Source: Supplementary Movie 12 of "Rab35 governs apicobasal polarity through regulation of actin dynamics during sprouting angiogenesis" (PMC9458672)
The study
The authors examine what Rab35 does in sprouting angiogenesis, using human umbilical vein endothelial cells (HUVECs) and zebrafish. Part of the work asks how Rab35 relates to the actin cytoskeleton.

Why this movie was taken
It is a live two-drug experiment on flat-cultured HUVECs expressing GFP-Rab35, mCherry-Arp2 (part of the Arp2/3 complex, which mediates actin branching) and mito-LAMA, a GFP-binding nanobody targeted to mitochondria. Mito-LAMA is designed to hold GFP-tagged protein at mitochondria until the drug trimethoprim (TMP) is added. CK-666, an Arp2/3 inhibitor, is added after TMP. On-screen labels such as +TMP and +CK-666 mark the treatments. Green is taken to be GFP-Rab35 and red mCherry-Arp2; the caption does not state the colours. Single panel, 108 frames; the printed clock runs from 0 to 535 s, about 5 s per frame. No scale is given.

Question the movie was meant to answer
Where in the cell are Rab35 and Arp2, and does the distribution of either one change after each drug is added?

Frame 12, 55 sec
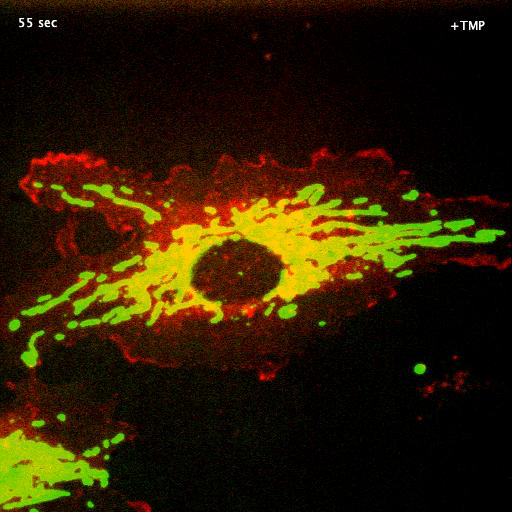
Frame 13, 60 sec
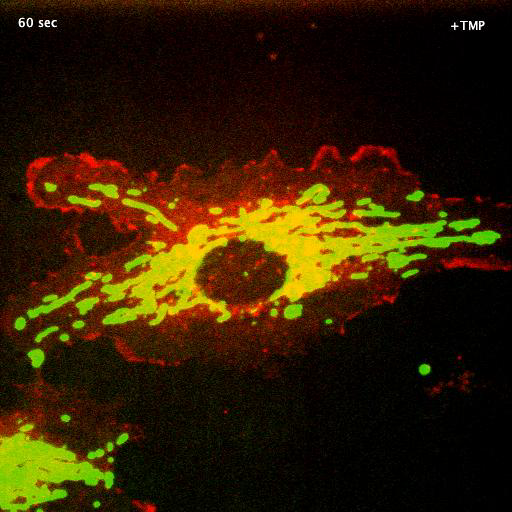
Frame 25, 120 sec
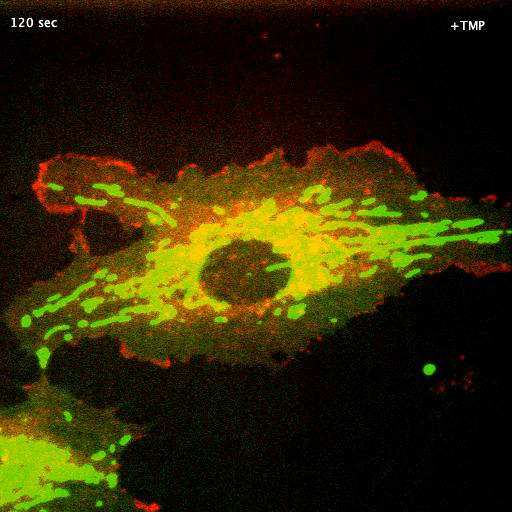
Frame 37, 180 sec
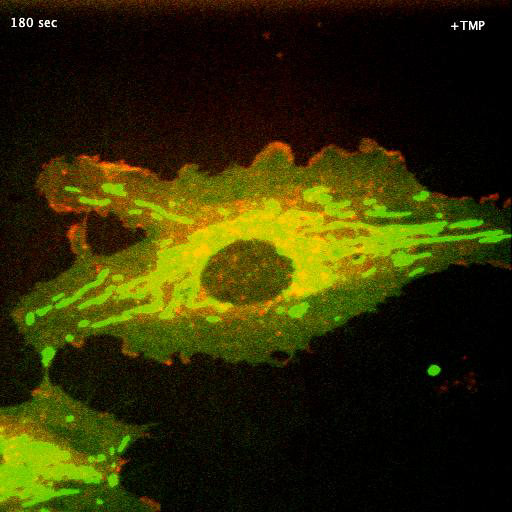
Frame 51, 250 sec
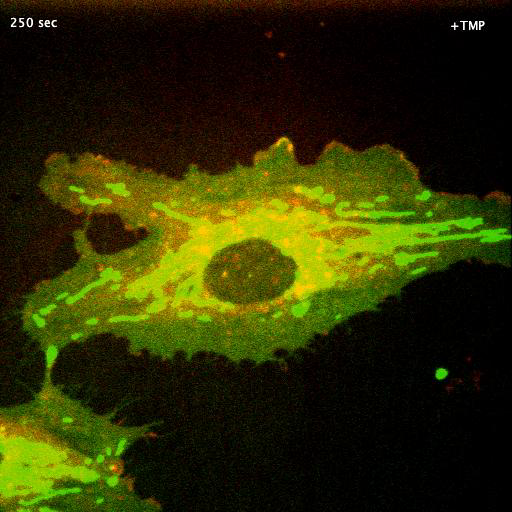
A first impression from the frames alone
Edge Arp2 is lost late in the regions that freed Rab35 fills late. Seen: by 120 s diffuse GFP-Rab35 fills the main lamella, while the side lobe and strand stay poor in Rab35 and keep strong mCherry-Arp2 rims. Between about 195 and 225 s the strand and lobe change from Arp2-dominated to Rab35-dominated, and their rims fade. The rest of the cell thus made this change earlier. Inference: the cell may contain its own dose series, with local Rab35 arrival preceding local loss of branched-actin edge, as if freed Rab35 lowers Arp2 retention or uses up a shared activator. Against a simple rule: the lower margin was already thinning before TMP, the upper right edge kept Arp2 while Rab35-rich, and the upper peak holds both. Focus change or ruffle ageing could give the same order.

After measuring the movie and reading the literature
Arp2 edge loss does not track Rab35 arrival
After trapped Rab35 is released, Arp2-rich cell edges fade, and in three cells measured (one of them a knockdown) the place and order of fading did not consistently follow where and when Rab35 arrived.

The tests that could prove a cause, above all release of GFP alone, are not among these movies. What can be checked is timing, and it does not support a local link between Rab35 arrival and Arp2 loss.

In this one cell, freed GFP-Rab35 does reach the side lobe later, and the lobe's Arp2 edge is lost a little later too. The lobe half-fills at about 160 s against 127 s elsewhere; its Arp2 rims half-fade at 165 s against 140 s. Part of the lobe's red look is a lower Rab35 plateau. The upper right edge, filled earlier, keeps a remnant of Arp2 longer than the lobe.

The strand breaks the proposed order. It half-fills at 130 s, no later than the main cell, and its Arp2 rim excess grows from 41 to 74 while Rab35 is filling it. At 200 s Rab35 is at 90% of plateau and the rim is still strong; it then falls by half within 20 s. That it is a ruffle turning over is an inference.

Across 19 rim segments the two times are not correlated (rho 0.18), although a rule with a 20 s spread would be found in 93% of simulations with independent segments. In the 9 strongest rims the correlation is very high (rho 0.97). That favours the first reader, but those segments are neighbours from few regions, and at the middle threshold the trend vanishes without the lobe.

The ordering repeats in 0 of 2 other Arp2 cells. In Movie 13 (DENNd1c knockdown) 22 segments show no correlation at the four thresholds tried, although Arp2 loss does follow Rab35 half-fill in 18 of 22. An arm with almost no visible Rab35 loses its rim, but that arm also dims. In Movie 10, 5 of 6 scored segments lose Arp2 first; at the upper right the rim goes from 88 to 27 while GFP goes from 3 to 4.

What remains is fading of the edge signal after TMP in 5 of 5 LAMA cells viewed. Drug addition, light, bleaching or a whole-cell action of Rab35 cannot be separated here. The passages read do not discuss fading before CK-666, and Fig. 6i's inset is the lower margin. Published work gives Rab35 both actin-clearing (PMC5331220) and ruffle-promoting (PMC5902610) roles.

Verdict: lobe delay real and small; strand not late in Rab35; local dose-series inference not supported.

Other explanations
1. Local dose effect (Rab35 arrival causes local Arp2 loss). For: lobe lags in both; rho 0.97 in 9 strongest rims; Arp2 loss after Rab35 in 18 of 22 Movie 13 segments. Against: gone without the lobe at rim >=40 (rho -0.07), strand wrong, 0 of 2 other Arp2 cells show the ordering. About 7%.
The following are candidate causes of the general fading, and are compatible with the best explanation; the numbers are judgements.
2. Whole-cell Rab35 effect without local timing (for example through Rac1, which the paper finds RAISED when Rab35 is lost). For: edge signal falls after TMP in 5 of 5 LAMA cells viewed. Against: in Movie 10 it begins before Rab35 is visible near those edges. About 30%.
3. TMP/vehicle, medium disturbance, light or bleaching. For: whole-frame red falls over time in 3 of 3 Arp2/LAMA movies, after an initial rise in Movies 12 and 13; lobe rims fell before TMP; without LAMA or TMP, Movie 8 rims decline in its first 50 s (bottom 55 to 33; its CK-666 label is absent at 45 s and present at 70 s). Against bleaching alone: rim EXCESS over interior is lost and spiky edges replace ruffles. About 45%.
4. Focus or thickness. For: lower lobe plateau; image jump at frames 12-13. Against: mitochondria, strand and nuclear spots remain resolved through 195-240 s. About 10%.

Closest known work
Nearest experiment: PMC9458672 (source, passages opened): same movie; reports Rab35 arrival at cortical Arp2 and dissociation by CK-666, not regional Arp2 loss after TMP.
Nearest mechanism: PMC5331220 (passages opened): Rab35 recruits MICAL1 to oxidise and clear F-actin at the abscission site; Arp2/3 subunit p34-Arc is present in MICAL1-depleted bridges. Same: Rab35 acting locally against actin. Differs: abscission bridge, not a lamellipodial edge or acute release.
PMC5902610 (passages opened): RAB35 promotes circular dorsal ruffles through p85/PI3K; its loss did not affect lamellipodia. Differs: positive effect, slow expression changes; goes against a simple Arp2-lowering role.
PMC4502309 (abstract in a check, passages opened in a check, mostly references): Rab35 on phagocytic cups, with ACAP2/ARF6. Differs: no Arp2 timing.
PMC7544914 (abstract only, a check, not opened): Rab35 promotes tunnelling nanotubes.
No paper found in 6 searches on local Arp2 loss timed to Rab35 release. What is left as new: no supported claim; only an unexplained general edge fading after TMP that the passages read do not discuss.

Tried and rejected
Simple thresholds on red plus green included the red halo above the cell, so masks were redone with local background subtraction. Late masks follow the edge; those before about frame 19 are incomplete, so Movie 12 kinetics were scored from about 75 s on. Segments 18 and 35 (the upper peak that holds both proteins) gave no values, so that counterexample was not scored. Fixed-box top-hats on unregistered frames are coarse: main-movie GFP there is confounded by drift and by the mitochondria filter, so only registered values are used for Movie 12. In that coarse measure the main-movie strand rim falls steadily from 97 to 18 by 175 s, unlike the registered strand measure; the registered one agrees with the images, where the strand rim is bright at 180-195 s. Movie 10's mask missed part of the lower lobe and gave 6 valid segments; hand boxes were added. Negative 'excess' in mitochondria-rich segments is not rim and was excluded. Threshold dependence of the correlation is reported, including where it favours the first reader.

